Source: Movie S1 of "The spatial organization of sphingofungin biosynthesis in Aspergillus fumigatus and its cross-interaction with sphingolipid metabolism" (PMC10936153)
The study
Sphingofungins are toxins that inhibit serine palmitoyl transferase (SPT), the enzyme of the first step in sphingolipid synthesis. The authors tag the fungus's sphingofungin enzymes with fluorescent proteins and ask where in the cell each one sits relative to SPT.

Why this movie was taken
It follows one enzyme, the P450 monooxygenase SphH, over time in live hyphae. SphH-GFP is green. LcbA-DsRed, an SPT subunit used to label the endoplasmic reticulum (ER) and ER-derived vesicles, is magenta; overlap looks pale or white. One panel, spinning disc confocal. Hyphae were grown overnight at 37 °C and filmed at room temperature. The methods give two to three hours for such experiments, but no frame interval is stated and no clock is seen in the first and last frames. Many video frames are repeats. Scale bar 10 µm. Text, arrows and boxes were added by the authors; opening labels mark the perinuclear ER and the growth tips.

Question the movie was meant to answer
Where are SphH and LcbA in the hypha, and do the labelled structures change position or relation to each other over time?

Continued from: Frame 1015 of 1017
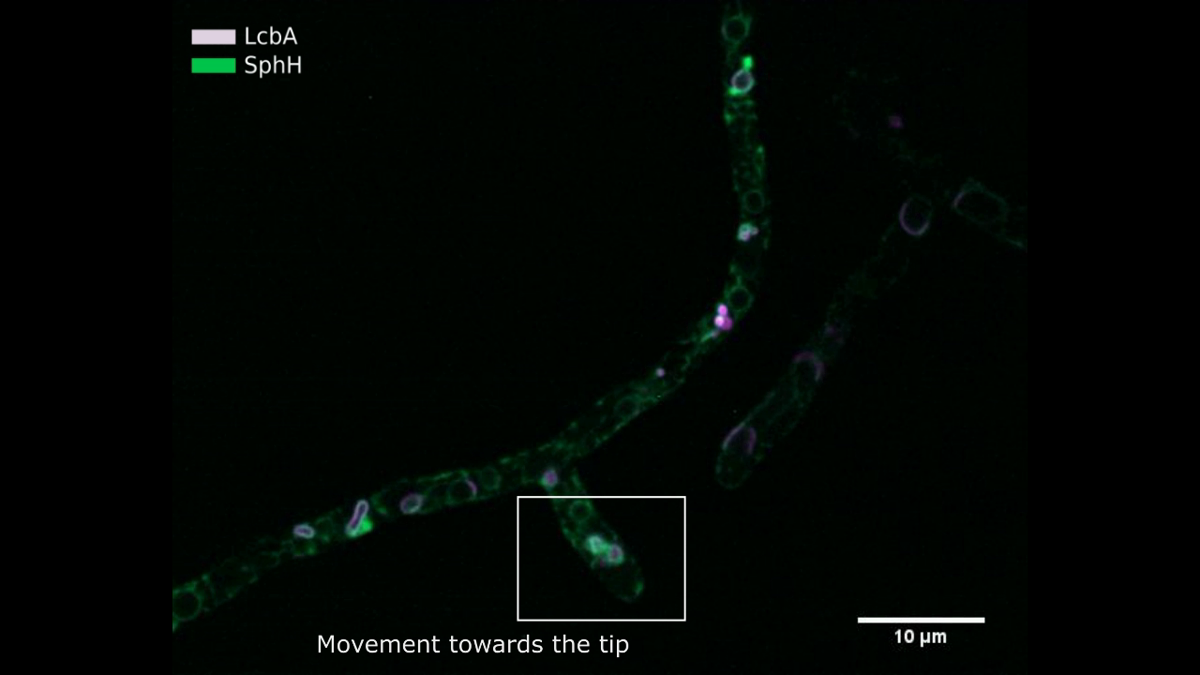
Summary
SphH, a sphingofungin-making P450, occupies the nuclear envelopes and connecting ER of these multinucleate hyphae. LcbA, a subunit of the toxin's target SPT, is patchier, marking some envelopes and compact ER-derived bodies. No clock is shown, so times are frame numbers.

From frames 1 to 223, nuclei travelled several micrometres independently, usually keeping their LcbA level, while bodies at the bend separated and regrouped. By frame 340, paired vesicles resolved into hollow rings carrying both proteins. By frame 454, nuclei in the neighbouring hypha had moved in opposite directions, which favours local motors over bulk flow alone. After about frame 480 those nuclei almost stopped for the rest of the movie. Between frames 550 and 583, parent-hypha envelopes became rod-like or angular; from about frame 640 many small rings were present, probably through mitosis. A shared drift along part of the upstream arm followed by frame 844, so flow may contribute locally. Mixed compartments then moved tipward in the branch, mainly between frames 890 and 973, and nearly stalled by 1015. Each tip advanced less than 1 µm.

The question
The movie answers this partly. Location is fairly clear: SphH marks perinuclear and peripheral ER, and LcbA shares some envelopes and vesicles (frames 1, 118, 223, 340, 1015). Movement is clear: nuclei and vesicles relocate throughout in the parent hypha and its branch, and until about frame 480 in the neighbour; mixed compartments move tipward (frames 890–973).

Their relation is dynamic but only partly resolved. Overlap recurs to the end, yet SphH-dominated envelopes persist and LcbA-rich bodies gain or lose apparent SphH, at least once in step with a field-wide focus change (frame 453). Over the movie the neighbouring hypha loses about six-fold of its SphH signal and four-fold of its LcbA, against roughly two-fold for each in the parent. Bleaching alone should not differ so much between hyphae, so a declining hypha or focus probably adds to it. Single-plane imaging cannot separate shared membrane from tight contact, or show whether the enzymes interact or protect SPT.

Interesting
1. Envelopes within one cytoplasm carry unequal LcbA, even when pressed together (frame 334). Diffusion between envelopes may be restricted, or DsRed may cluster. I am confident of the uneven labelling, not its cause. Photobleaching recovery with a monomeric LcbA tag, expressed at native levels, would test it.

2. Small rings appear throughout the parent hypha and branch between frames 583 and 715, but not in the neighbour. This suggests nearly synchronous mitosis with SPT unequally distributed among daughters. I am only moderately confident: the neighbour had already stopped moving, so it is a weak control, and vacuoles, rounded ER or stress could look similar. The bright ER patches that precede the rings resemble stress, since in *A. nidulans* peripheral ER aggregates under reductive stress but does not change in mitosis (PMC3691152). A histone marker with vacuole staining and z-stacks would decide.

3. Neither tip visibly grows, yet organelles keep moving in the parent hypha while they stop in its neighbour under the same light. Transport may be uncoupled from extension, and the two hyphae may differ in health. Cooling from 37 °C or light damage may have stopped growth. I am sure of the stall and the difference, unsure of the reason. Filming at 37 °C with low light and a viability dye, with and without microtubule or actin inhibitors, would separate growth, transport and damage.

